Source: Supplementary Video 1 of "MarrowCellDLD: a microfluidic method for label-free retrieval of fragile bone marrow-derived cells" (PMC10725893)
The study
The authors build a transparent PDMS-on-glass microfluidic chip with an array of micropillars (deterministic lateral displacement), intended to sort cells by size, and test it on cultures containing progenitors and cells at several stages of differentiation.

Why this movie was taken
It shows the chip in operation. Cells in suspension are pushed by pressure through a central inlet, with a sheath flow on each side. Rows of straight (untilted) pillars lie before and after a tilted pillar array; two outlets follow. Imaging is transmitted light, without fluorescence. The movie is edited from several clips; printed text names each part, and an inset drawing appears in at least one. Magnification differs between clips; scale bar 100 µm. Frame timing is not given. The cells are probably mouse OP9 bone marrow stromal cells induced to become adipocytes, but the caption does not say so; the chip's size cutoff is also not stated for this movie.

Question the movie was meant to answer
What paths do cells of different sizes take through the pillar array, and do they stay intact?

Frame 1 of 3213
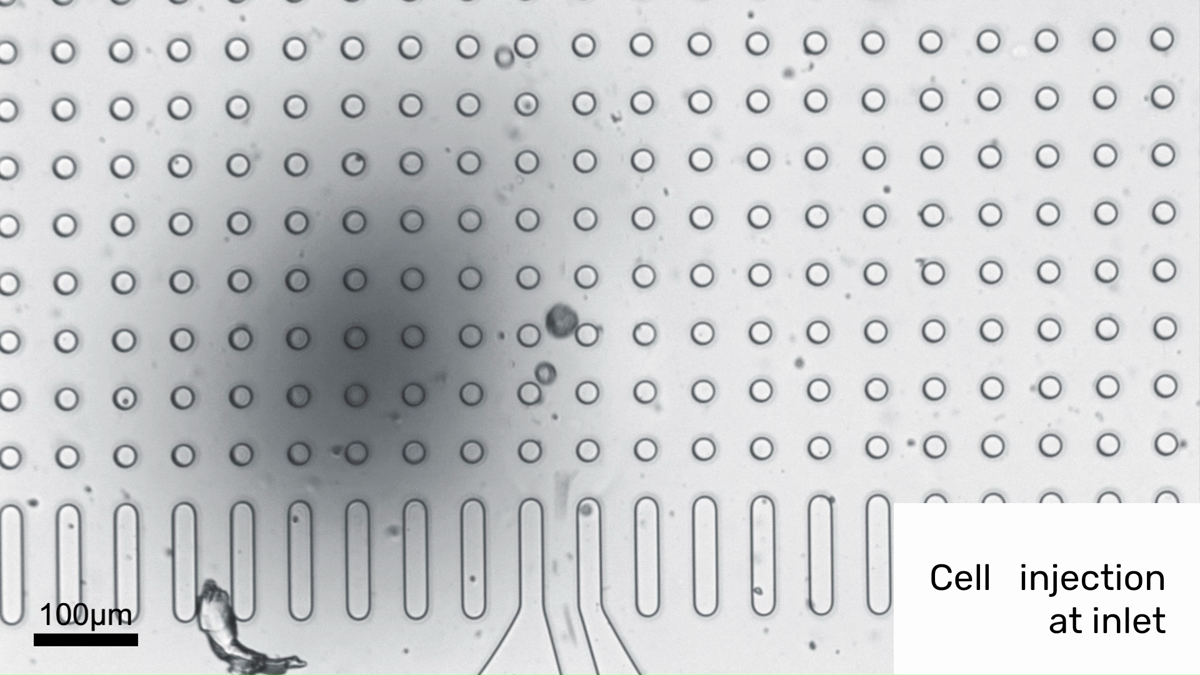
Cells in suspension are being carried out of the central inlet into the straight-pillar region, where they should travel in single file before any sorting begins. Cultured stromal cells lifted off their substrate lose their spread shape and round up under cortical tension, so diameter becomes a usable trait. If these are OP9 cells turning into adipocytes, as is probable, maturing cells should be larger and loaded with lipid, and easily ruptured. Flow at this scale is laminar, and the two sheath streams should confine the cells to a narrow central path. In the tilted array downstream, cells above a critical diameter should be bumped sideways at each pillar, while smaller ones zigzag along the mean flow. The experiment asks whether cells separate that way and survive it.

Just beyond the nozzle, a dark, granular cell about 30 µm across nearly fills a gap of similar width, close to a smaller cell of about 20 µm; another small round cell lies farther along. All have continuous outlines, so they appear intact, though the granules cannot be identified as lipid without staining. Faint streaks in the nozzle are probably cells blurred by fast flow. The broad shadow is out of focus, not a cell mass.

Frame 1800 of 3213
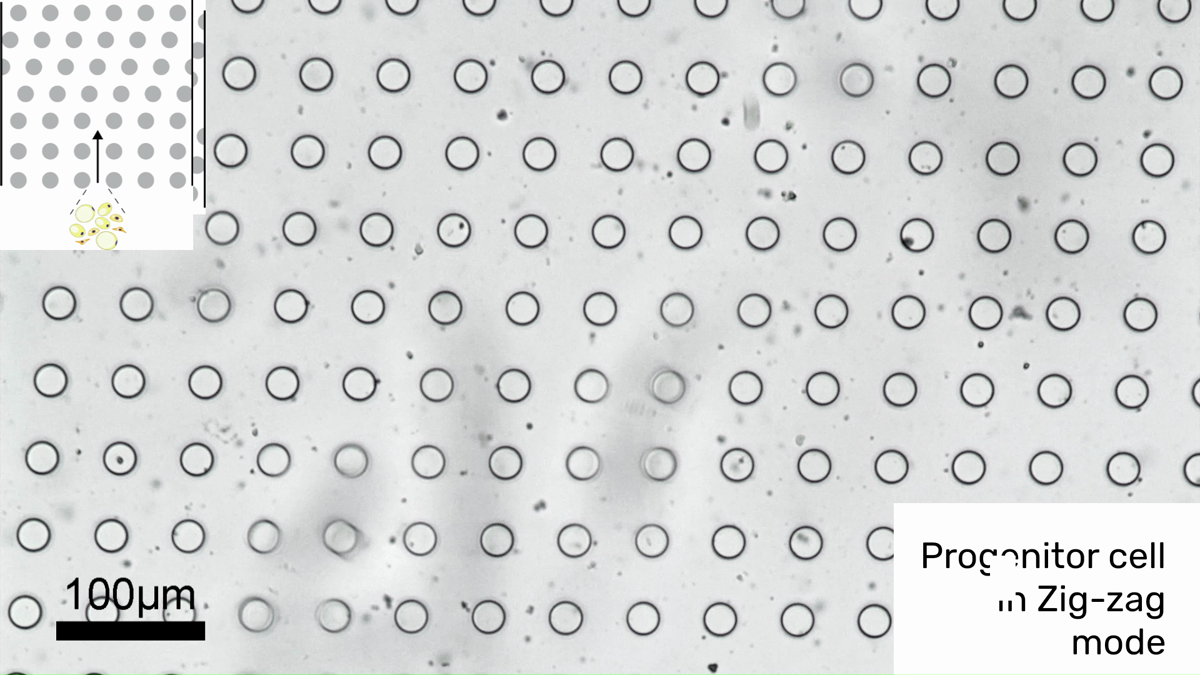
The stream carries rounded cells of mixed size into the straight pillars, and one later clip, labelled as a progenitor in zigzag mode, follows them into the tilted array. During injection cells enter singly or in loose groups, outlines continuous, and over the clip they occupy about four neighbouring lanes, mostly a central one. Focusing is looser than the single file I predicted; crowding at the nozzle or uneven sheath flow could explain this.

Two small cells enter touching, lodge briefly against the upstream face of a pillar while their neighbours move on, then roll around it and travel on still paired, changing orientation as they go. Flow past a pillar did not pull them apart, so they are probably stuck to each other, and a pair would present a larger effective size to a sorter.

In the tilted array, a pale smear about 10 µm wide between pillars is probably the progenitor, stretched by motion blur. Each row shifts by roughly a tenth of the spacing and gaps are about 28 µm, so the standard empirical relation (PMC10043002) gives a cutoff near 13 µm. A cell this small should keep its centre within the streams that slip between pillars. One position cannot show its path or its integrity.

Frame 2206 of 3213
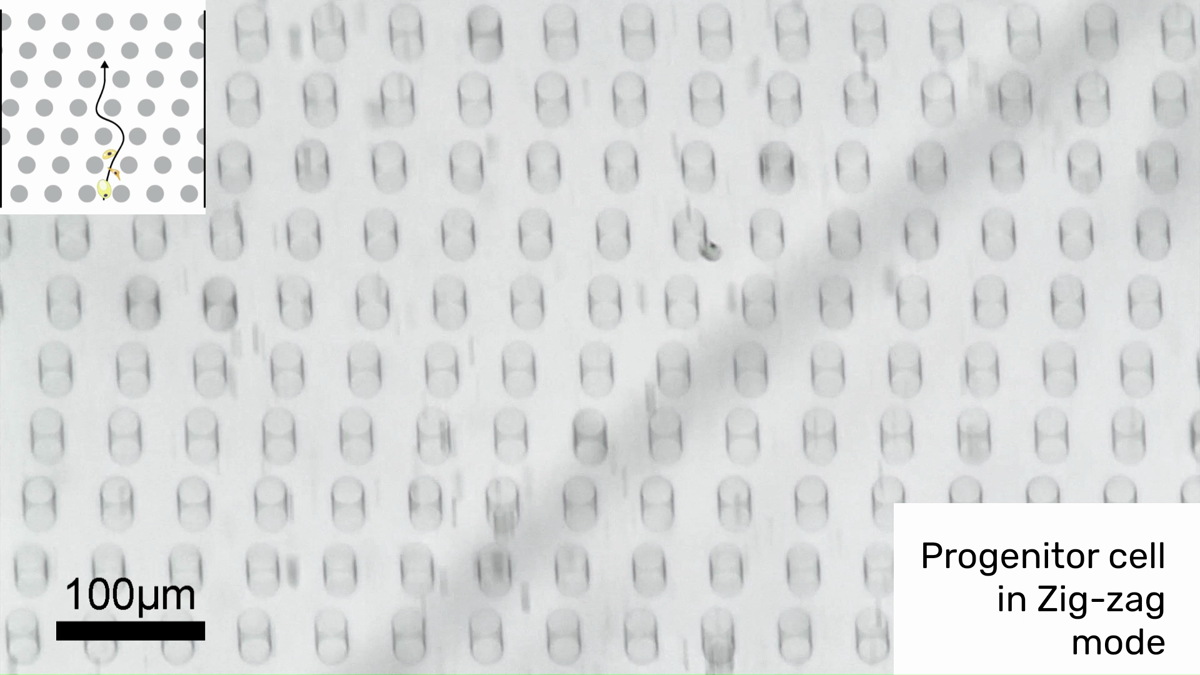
The labelled progenitor is zigzagging: it holds a nearly straight course while the tilted columns of pillars lean across it, and it crosses them one after another. It stays one small rounded body wherever it is resolved. Its place between columns shifts steadily away from the side toward which the tilt pushes, until a pillar blocks it; then it slips over that pillar's upstream face and leaves past the opposite flank. About eight such crossings occur in this stretch, all in the same direction, which a bumped cell would not make.

One is especially clear because the array stands still. The cell touches the bumping-side shoulder of one pillar, is next just upstream of the following pillar in that column, slightly off its centre, and then lies beyond it on the other side. The thin stream hugging the pillar probably carried its centre around.

It is about 12–13 µm wide, barely at or below my estimated 13 µm cutoff, so the real cutoff may be larger or the soft cell may behave as a smaller one; in other such devices displacement depends on cell stiffness (PMC4213443). Elsewhere the camera travels with it, which blurs the array. No fragments are seen leaving it, but membrane integrity remains untested.

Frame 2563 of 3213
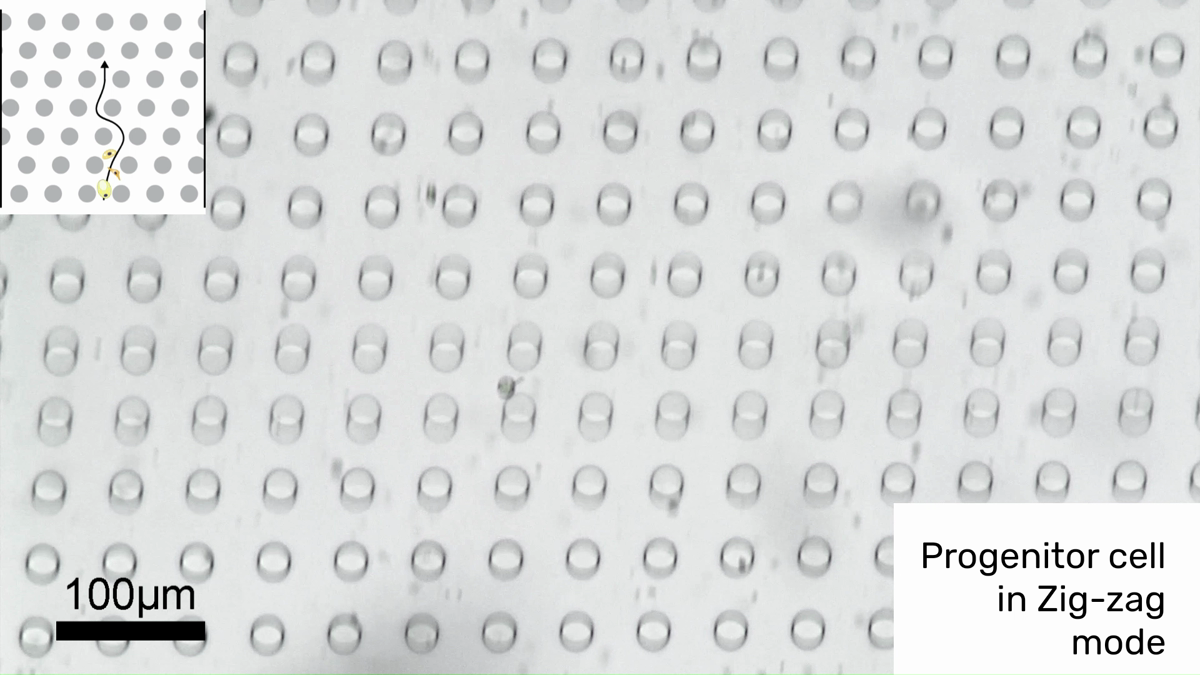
The progenitor goes on crossing column after column, and one crossing is caught while the array stands still. The cell lies just downstream of one pillar, slightly to the side toward which the tilt pushes; as it meets the next pillar in that column it slows, advancing only about 20 µm in one image, and slides about 15 µm sideways to the opposite flank. Back in mid-lane it speeds up to roughly 70 and then 100 µm per image, as a body should when it leaves slow fluid beside a wall for fast fluid between pillars. Over this stretch of about 190 µm it ends about 11 µm against the tilt, where a bumped cell would have moved about 19 µm with it.

It then leaves the view, and a matching small cell, probably the same one, is picked up again. That cell crosses about six more columns in the same direction.

The cell regains a round outline in open gaps, as cortical tension would produce. Gaps of about 28 µm are over twice its width, so squeezing is unlikely; blur or brief pillar contact better explains irregular outlines. Small particles keep their place on the array, so some material is stuck there, possibly debris or cell fragments. None visibly comes from this cell.

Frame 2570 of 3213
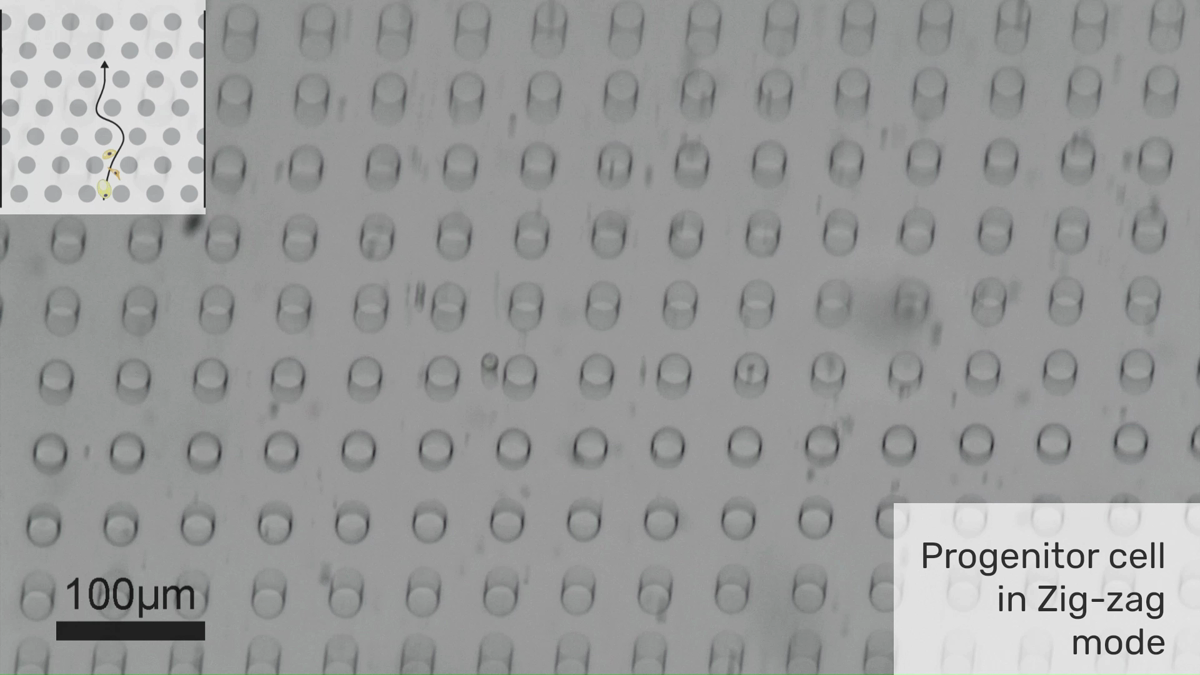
The progenitor keeps moving straight with the fluid after its latest column crossing, so the column it has just left leans further away from it. Debris fixed to the array serves as a landmark: against it the cell has advanced about 80 µm, nearly two rows, while drifting only a few micrometres sideways, against the tilt. It has gone from just behind one pillar's shoulder to the flank of another in the same column, two rows on.

That flank faces away from the side to which the tilt would push a bumped cell, which should ride the opposite face. A straight run this short would not prove zigzagging alone, but it is the expected glide between the repeated crossings already seen. Its passage around the intervening pillar is unseen.

The cell remains one round body of about 12 µm with a continuous rim. The dimming is an edited fade, so it says nothing about the cell's condition.

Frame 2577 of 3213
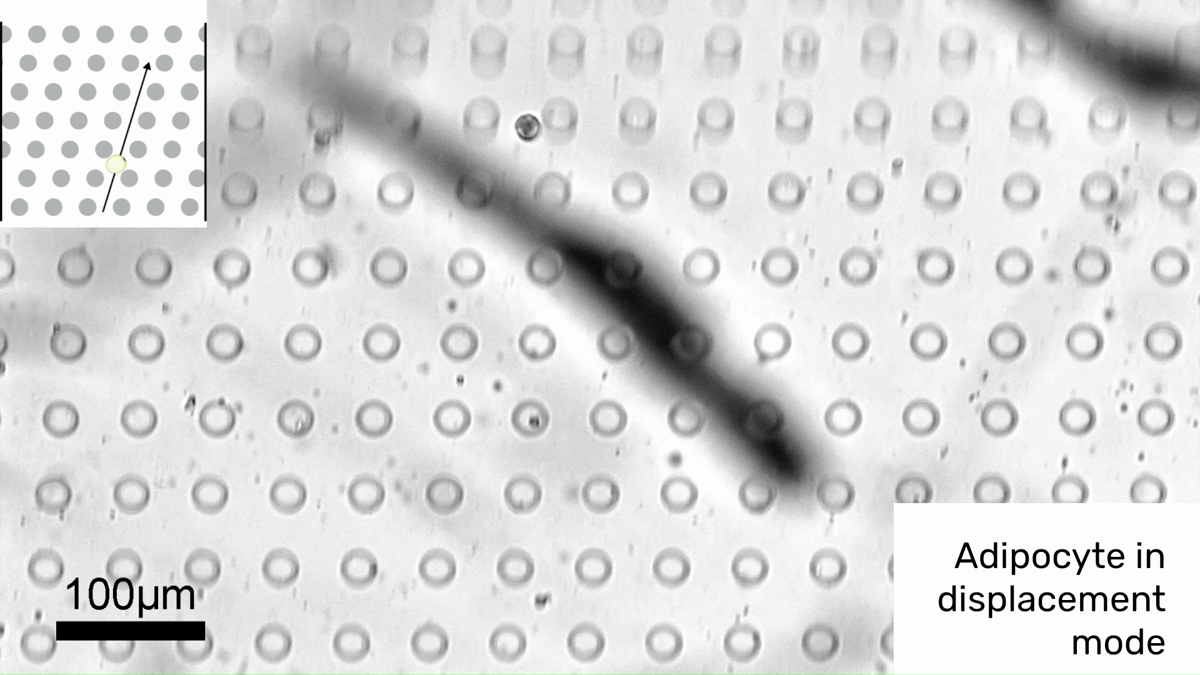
The movie cuts to a different cell, labelled an adipocyte in displacement mode, so the contrast with the progenitor reflects a different cell rather than a change in one. It is round and roughly 18 µm across, above my estimated 13 µm cutoff. Once a pillar crowds it, its centre should be too far from the wall to follow the thin stream around, so it should be bumped along the tilt row after row.

Its interior is dark and granular, as light-scattering lipid droplets would make it, though lipid is unproven. Its rim is continuous in a gap about 28 µm wide, so it fits without squeezing.

It has not yet shown displacement: it sits against the flank where the progenitor was last seen, opposite the face a bumped cell should ride. A single position therefore cannot tell the two modes apart; whether the cell later crosses columns or stays in its lane will. The long dark strand is out of focus, probably a fibre outside the flow rather than a cell.

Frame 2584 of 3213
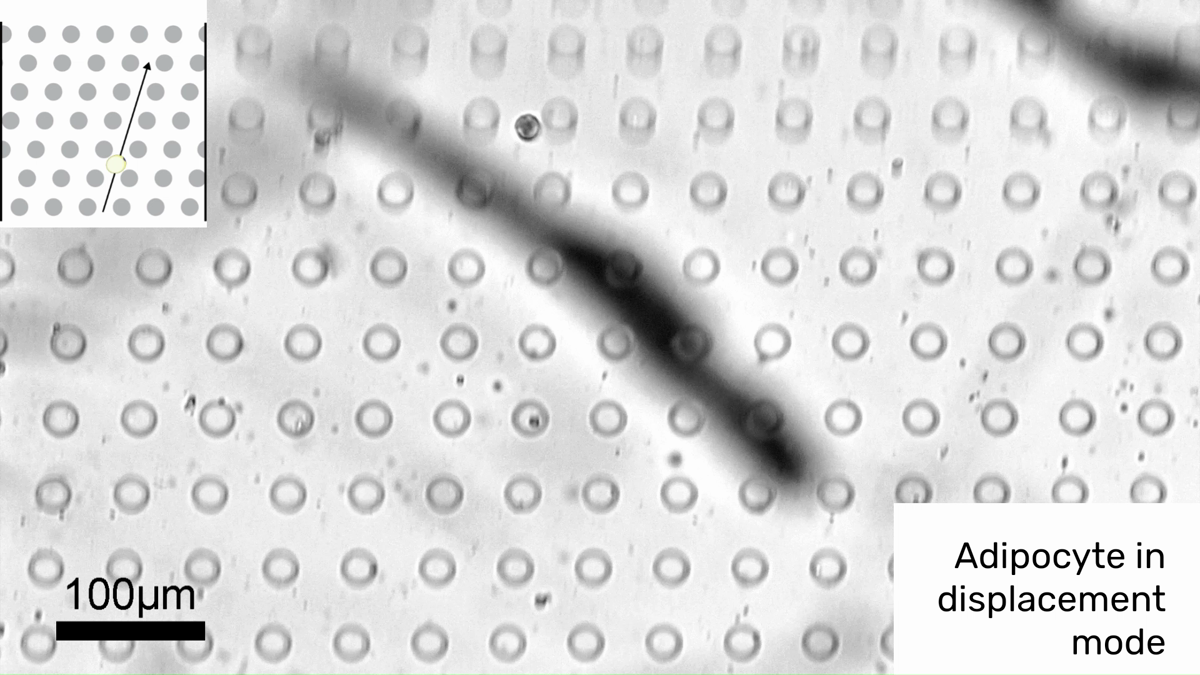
The adipocyte shows no progress over this interval because the same image is being repeated, as happens regularly throughout these tracking clips. Its unchanged position and outline against the pillar flank therefore say nothing about flow speed, adhesion or integrity, and displacement remains a prediction from its size of about 18 µm. To confirm it, the cell would have to advance over many rows while shifting sideways with the tilt, staying in one lane where the progenitor repeatedly changed lanes.

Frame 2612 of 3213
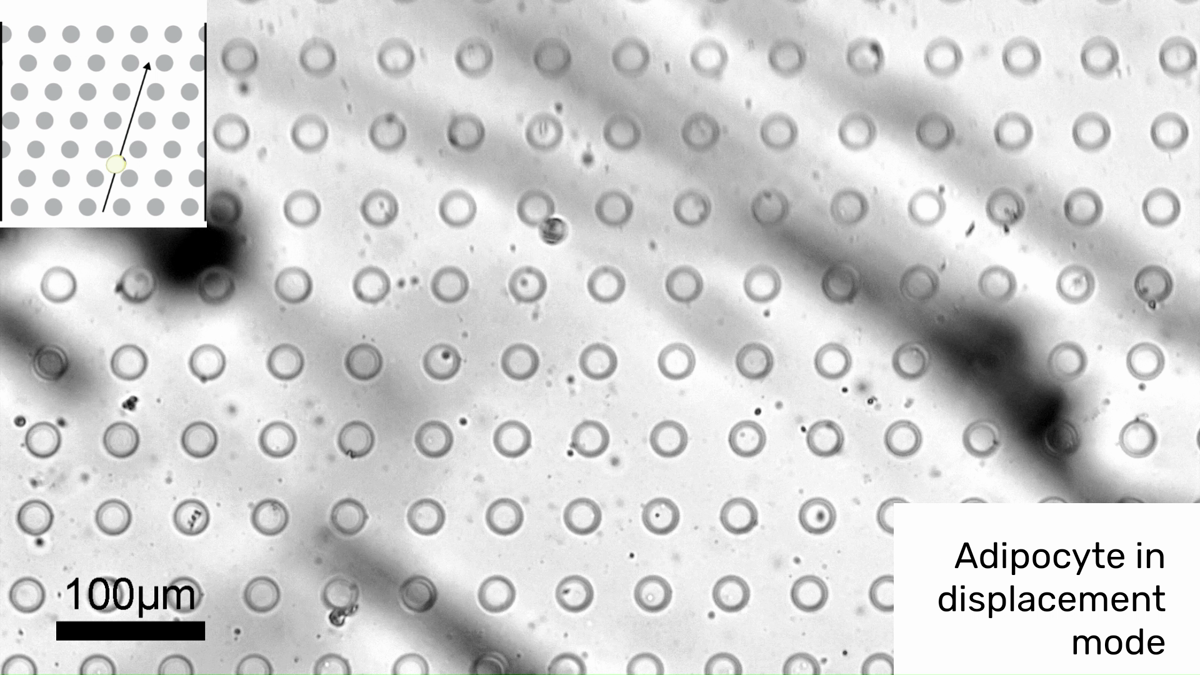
The adipocyte is carried nearly straight across its lane until a pillar blocks it, and that pillar gives it its first bump. Measured against debris fixed to the array, it advances about 250 µm, nearly five rows, while shifting only about 5 µm sideways; riding the tilt all the way would have given roughly 25 µm. It leaves the flank on one side, passes mid-lane as the slanted rows close in, and comes up almost head-on below a pillar, its centre only slightly to the side toward which the tilt pushes. One image later it lies at that pillar's flank on the same side, about 12 µm farther out, and then against the upstream shoulder of the next pillar in the column.

The progenitor, meeting pillars in much the same way, slipped around the other side. The larger cell, blocked close to the pillar's midline, is instead turned outward, as expected if its radius keeps its centre outside the thin stream. One bump does not yet show that it will stay in this lane.

The cell remains round, granular and about 18–20 µm wide, with no visible fragments leaving it.

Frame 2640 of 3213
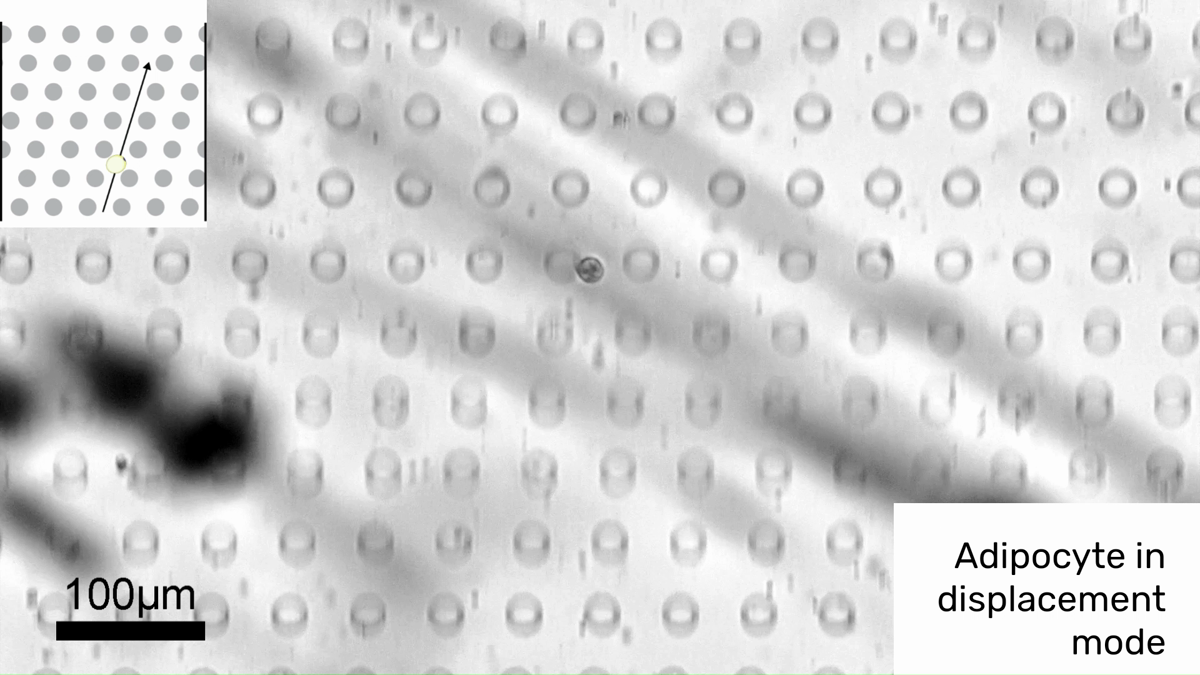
The adipocyte is now bumped repeatedly, as a cell above the cutoff should be. Measured against marked pillars, it has advanced about 100 µm, two rows, while shifting about 16 µm sideways with the tilt. It rounds the pillar on whose upstream shoulder it lay, tucks partway back behind it, is turned outward toward the next one's flank, tucks back again, and now lies against the same side of the third. That repeated nudge, without crossing into the next lane, begins to meet the test I set, though only over a few pillars. Its radius of about 9 µm probably keeps its centre outside the thin stream that would carry it around the other side.

The particles around it keep their places on the array throughout, so they are stuck debris and do not report where the fluid itself is going.

The adipocyte stays round, about 18 µm wide, with a continuous rim and no visible fragments after these contacts; subtler membrane damage would not show.

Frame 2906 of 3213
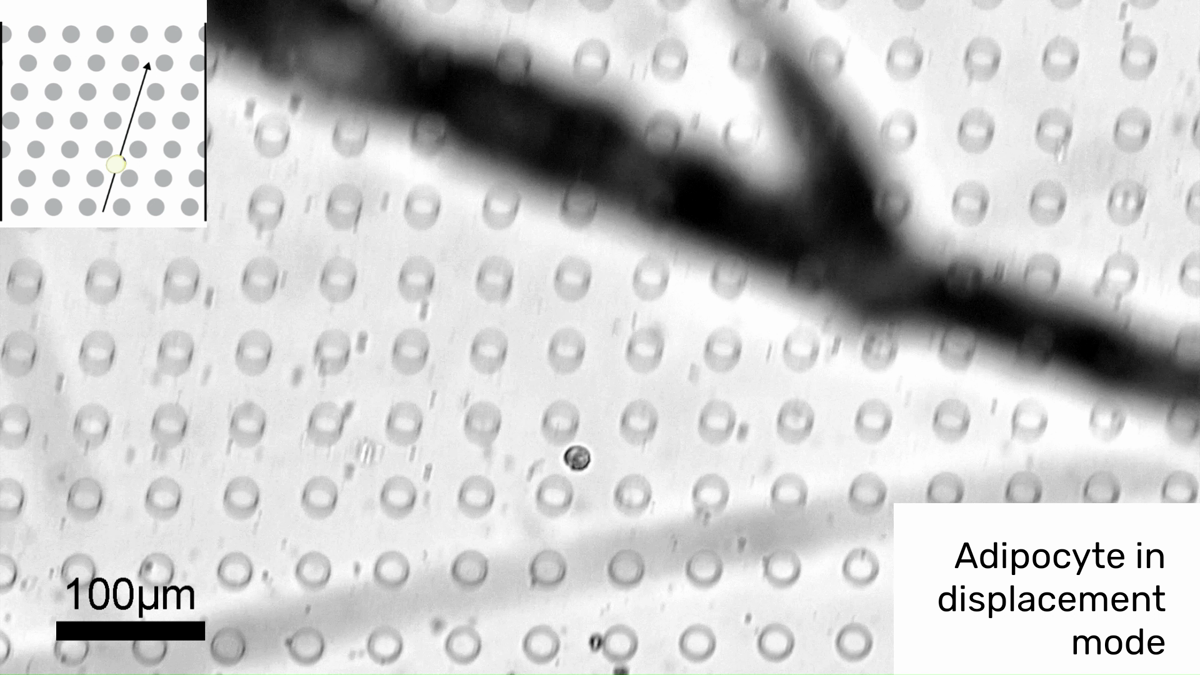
The adipocyte is now in sustained displacement: pillar after pillar turns it the same way, extending the three-pillar test. Wherever it can be resolved, it lies on the face of its nearest pillar toward which the tilt pushes, either against the flank, over the shoulder or partly behind it. Over the latest stretch, debris beside one pillar gives a fixed reference. The cell passes it, advancing about 270 µm, some five and a half rows, and shifting about 18 µm sideways without leaving its lane. The full tilt would give about 27 µm; most of the shortfall arises because it began pushed out at a flank and is now tucked between rows, where the streamlines draw it inward before the next bump.

Its blurring when the pillars come into focus shows that it is still carried by the flow rather than stuck. After these repeated passages it remains round, granular and about 18 µm wide, with a continuous rim and no visible fragments, so gross rupture is unlikely, though viability remains untested.

